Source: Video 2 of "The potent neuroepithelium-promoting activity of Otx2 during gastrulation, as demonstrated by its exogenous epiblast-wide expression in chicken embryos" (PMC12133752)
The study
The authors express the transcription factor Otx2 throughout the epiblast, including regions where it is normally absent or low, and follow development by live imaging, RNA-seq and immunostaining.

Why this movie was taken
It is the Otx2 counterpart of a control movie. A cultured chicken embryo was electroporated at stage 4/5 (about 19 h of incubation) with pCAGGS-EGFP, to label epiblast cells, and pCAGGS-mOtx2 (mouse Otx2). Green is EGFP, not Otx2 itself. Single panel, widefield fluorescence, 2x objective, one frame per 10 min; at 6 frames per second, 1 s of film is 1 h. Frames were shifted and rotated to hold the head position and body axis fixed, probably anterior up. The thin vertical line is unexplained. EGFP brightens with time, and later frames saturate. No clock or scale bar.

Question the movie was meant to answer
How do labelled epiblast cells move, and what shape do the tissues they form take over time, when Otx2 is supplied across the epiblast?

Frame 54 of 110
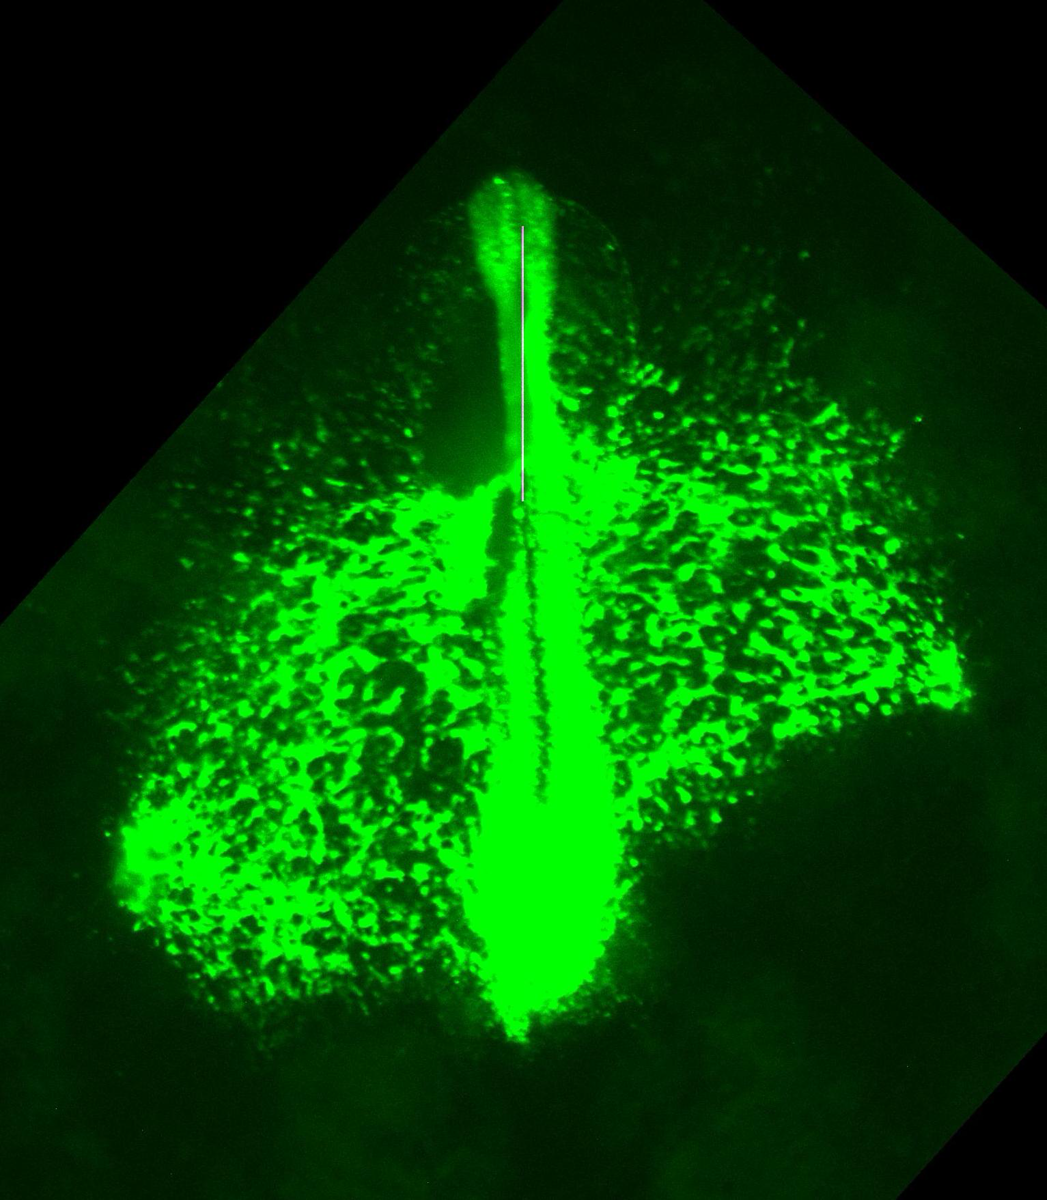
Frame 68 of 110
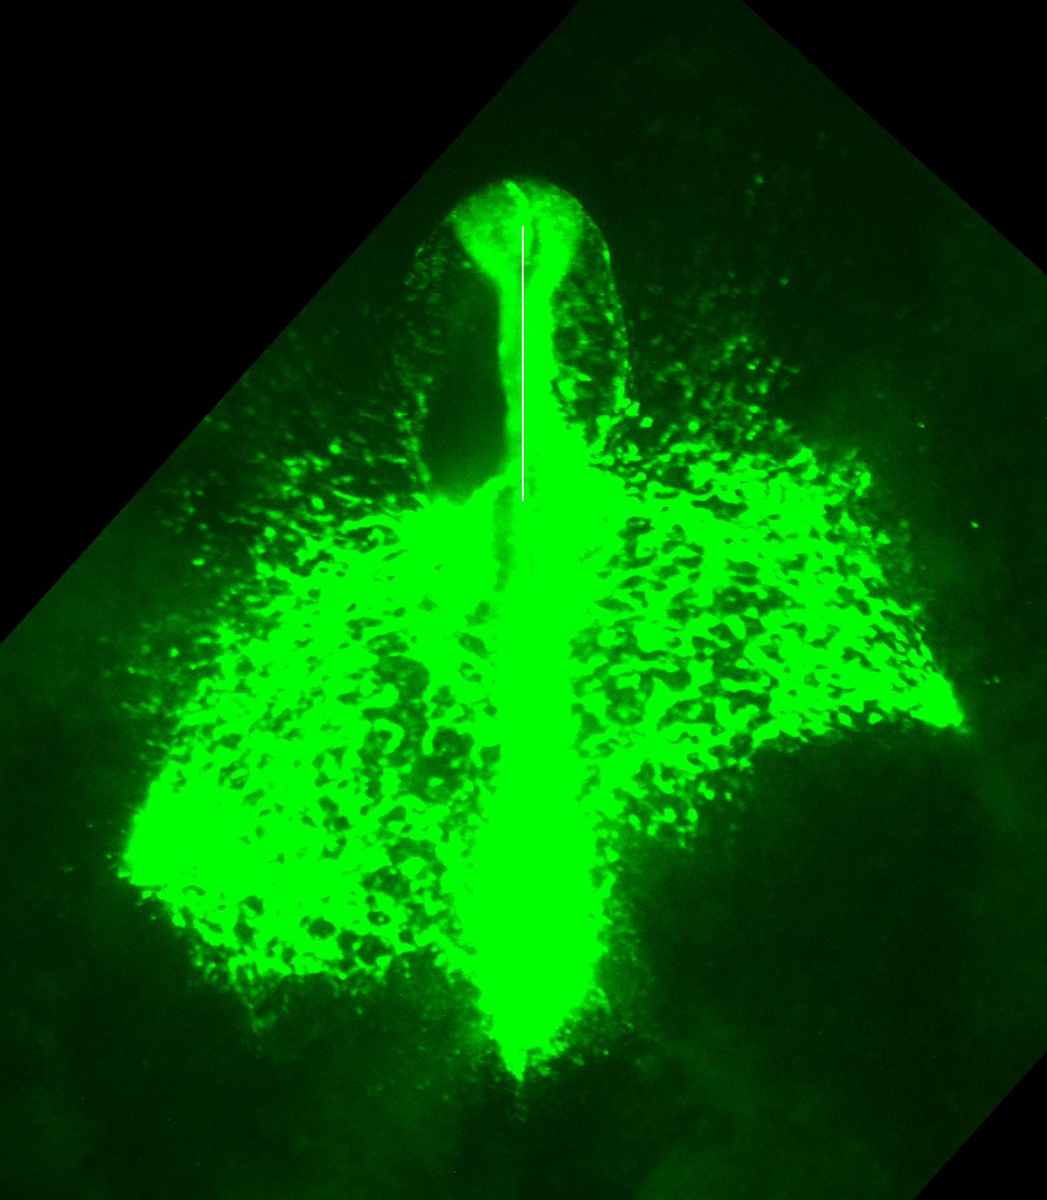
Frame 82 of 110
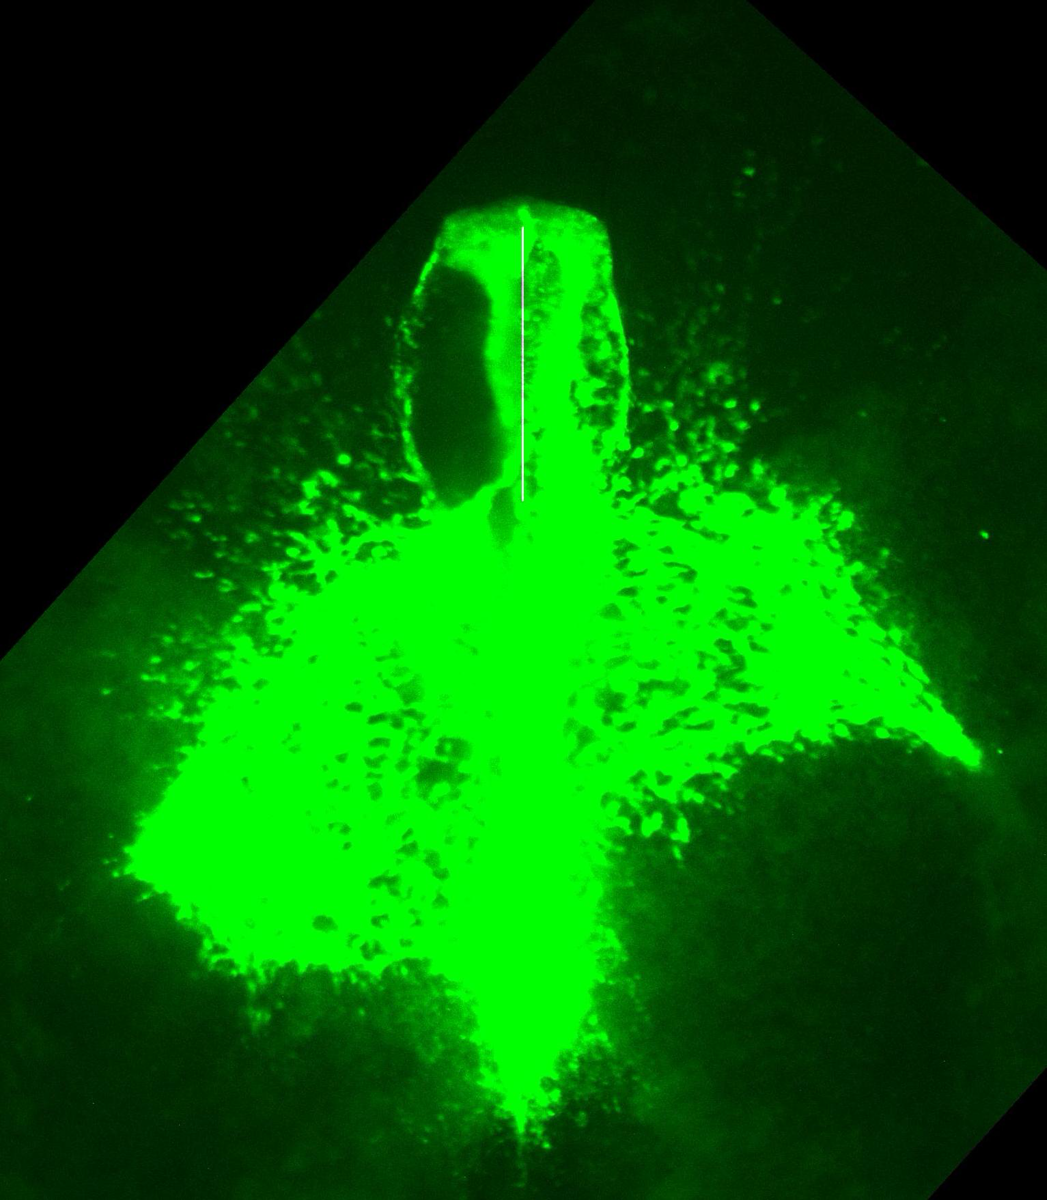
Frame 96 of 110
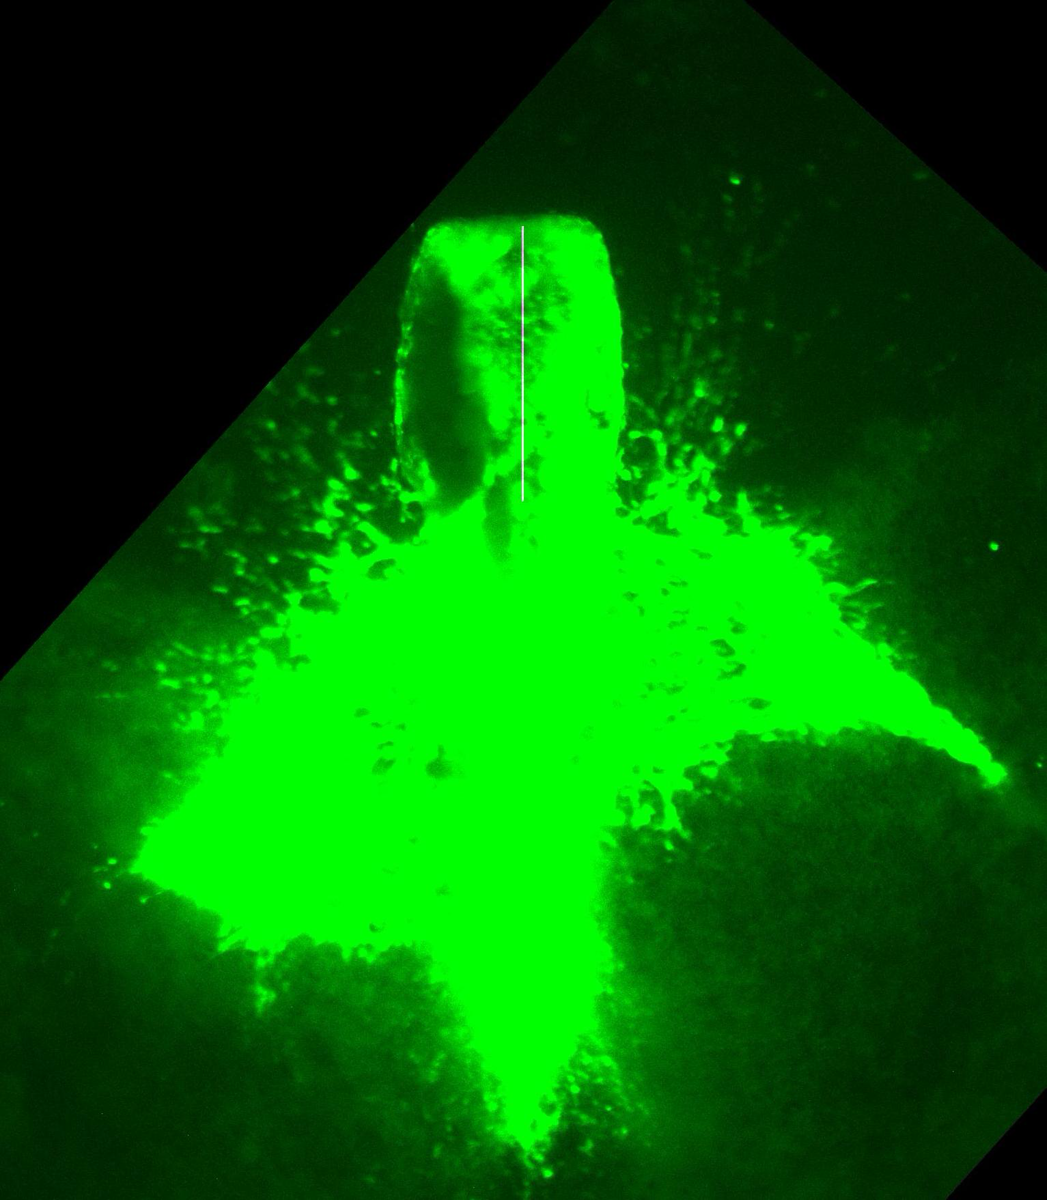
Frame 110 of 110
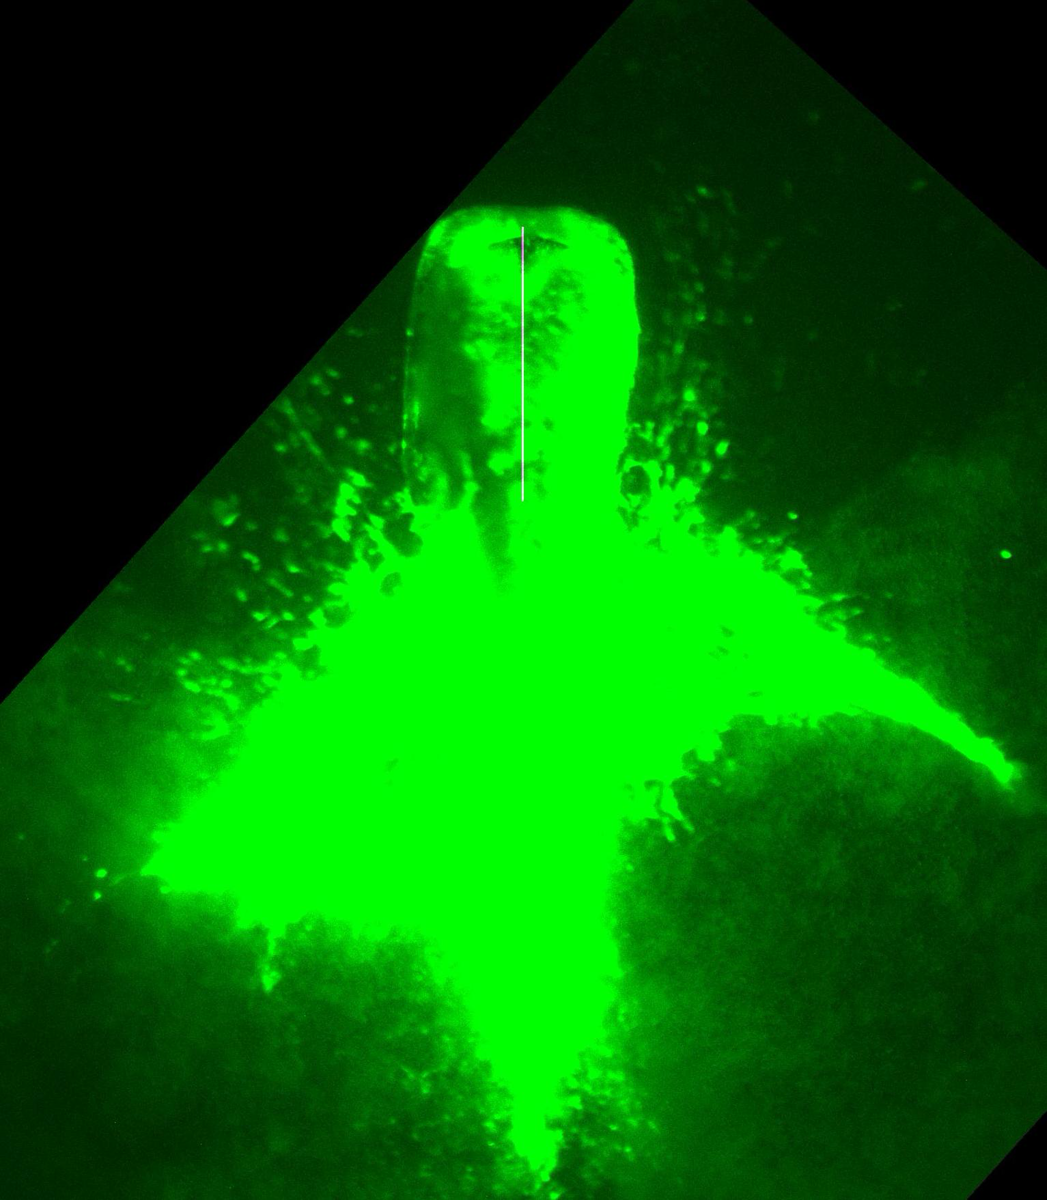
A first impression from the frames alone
The apparent brain opening starts inside the forebrain bulb and keeps labelled cells scattered across it. Frames: a dim slit appears in the front bulb around frames 66-68, off the midline. It then lengthens backward and broadens into a mottled wedge that never becomes evenly dark, while the rest of the embryo brightens. Background: the study describes reopening at midbrain-hindbrain level. Inference: in this embryo the parting may begin farther forward than that description suggests. The persisting labelled cells would fit a thin stretched roof, or a labelled floor seen through an open roof, so they bear on whether this is true unzipping or a swelling closed vesicle. An off-centre start might mean that one dorsal edge gives way first.

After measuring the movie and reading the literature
Brain reopening first shows inside the front bulb
In three of three filmed chick embryos given extra Otx2, the midline parting of the brain is first seen inside the front bulb and then runs backward over a speckled floor; the paper already shows and explains this unzipping, and whether the bulb had really closed before, or is forebrain at that point, is untested.

Three things the claim needs could not be tested here: depth (is there a roof?), regional markers (is the hind bulb forebrain?) and prior fusion of the bulb. The saturated control movie cannot serve as a firm negative either.

When Otx2 is supplied across the chick epiblast, the brain tube narrows and then parts along its back. The question was where the parting first shows and what the speckled area inside it is.

The slit in Movie 2 is real. At one bulb level the midline dip almost vanished at frame 60 and deepened by frame 68. It lies about 0.2 mm behind the head tip and is not the drawn line. The mottled texture is stable for some 30 frames.

Some measurements go against a clean reopening. Only one of three bulb levels showed the groove nearly closing. At the hindmost of them it stayed open to view throughout and did not deepen when the slit appeared. Widening of the tube is noisy and not strictly front to back.

The off-centre start is not evidence of one edge failing. The slit is near 60% of the width in the front of the bulb and 42-50% at its base, and its leaning line runs close to the older groove.

In both other Otx2 movies, making three of three, a slit is also first seen inside the bulb. Movie 3 shows a lens that lengthens backward. Movie 4, barely saturated, shows two edges parting backward over dotted cells. This order was read by eye; an automatic tracker failed.

The best reading is unzipping that exposes labelled inner wall and floor. The paper supports it: edge clusters stay on the margins, inner cells keep their places, and a section of another Otx2 embryo shows an open plate with no roof at midbrain level. A swelling closed vesicle is unlikely but not excluded at bulb level. The cause, unbending under high Otx2, is the authors' proposal and was not tested here.

Most of this is therefore in the source. It describes midbrain-to-hindbrain unzipping and an unaffected forebrain, while its Figure 5C shows an uncommented slit in the bulb ahead of the midbrain-hindbrain box. Figures 3 and 7 add no onset position. What is left is a small point: in three embryos the first visible parting is farther forward than the wording suggests. It could be an anterior neuropore that never fused, since normal chick closure starts at the midbrain and zips forward, or the hind bulb may already be midbrain. Sections and regional markers at bulb level, before and after the slit appears, would settle both.

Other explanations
1) Closed vesicle swelling under a thin labelled roof (about 10%). For: no depth; the bulb widens as the slit appears. Against: discrete edges part in Movie 4 and the section has no roof, but that is one other embryo, at midbrain level. Needs bulb-level sections; cannot be run here.
2) The bulb was never fully fused (late anterior neuropore) and parting spreads back from it (about 40%, compatible with the main explanation). For: chick closure starts at the midbrain and zips forward (PMC13680966); groove at y=260-280 persists from f50; in Movie 3 the bulb slit appears soon after the tube behind it closes. Against: the dip at y=240 nearly vanished at f60; the slit begins about 0.2 mm behind the tip, and in Movie 3 it narrows toward the front at f66-72.
3) The hind bulb is already midbrain, so the paper's midbrain start is exact (about 45%). No marker to test it. Against: the authors' mid/hindbrain box at st. 9 starts behind the bulb, with a slit visible in front of it in Fig. 5C(b).
4) Overlay, focus or display effect (under 5%): slit is separate from the line, moves with tissue, and occurs in 3 of 3 movies.
5) One dorsal edge giving way first (about 5%): slit lies on the leaning seam and between two similar edges in Movies 3 and 4.

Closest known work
Nearest: PMC12133752 (source, opened in parts). Same unzipping, direction, stage and floor cells. Left over: that the first visible slit lies inside the bulb in 3 of 3 Otx2 movies, farther forward than the text's midbrain start.
PMC13680966 (opened, passages): normal chick closure starts at the midbrain and zips both ways; closing, no Otx2. It cites van Straaten 1993 on posterior reopening, which I saw only as a citation.
PMC4552865 (opened, passages): VICKZ and midbrain epithelial integrity; no unzipping in the passages read.
PMC8126771 (search opening only, not opened): mouse hindbrain neuropore closes faster from its front end.
Six searches returned no separate report of a bulb-level start; this covers only the openly licensed set.

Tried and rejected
First contour measurement jumped between features; one script failed; it was redone with the line removed and bands averaged. Widths behind y=300 were not used after about f78, and the sideways order of widening was not clean. The two-ridge tracker on Movies 3 and 4 failed on openings plain to the eye and gave onsets in no consistent order, and peak lists were unstable; so the backward order in Movies 3 and 4 rests on frames and kymographs read by eye, not on an automatic measurement. The saturated control gives no strong negative. A separate dark T-shaped mark near y 240 at f104-110 is unexplained.

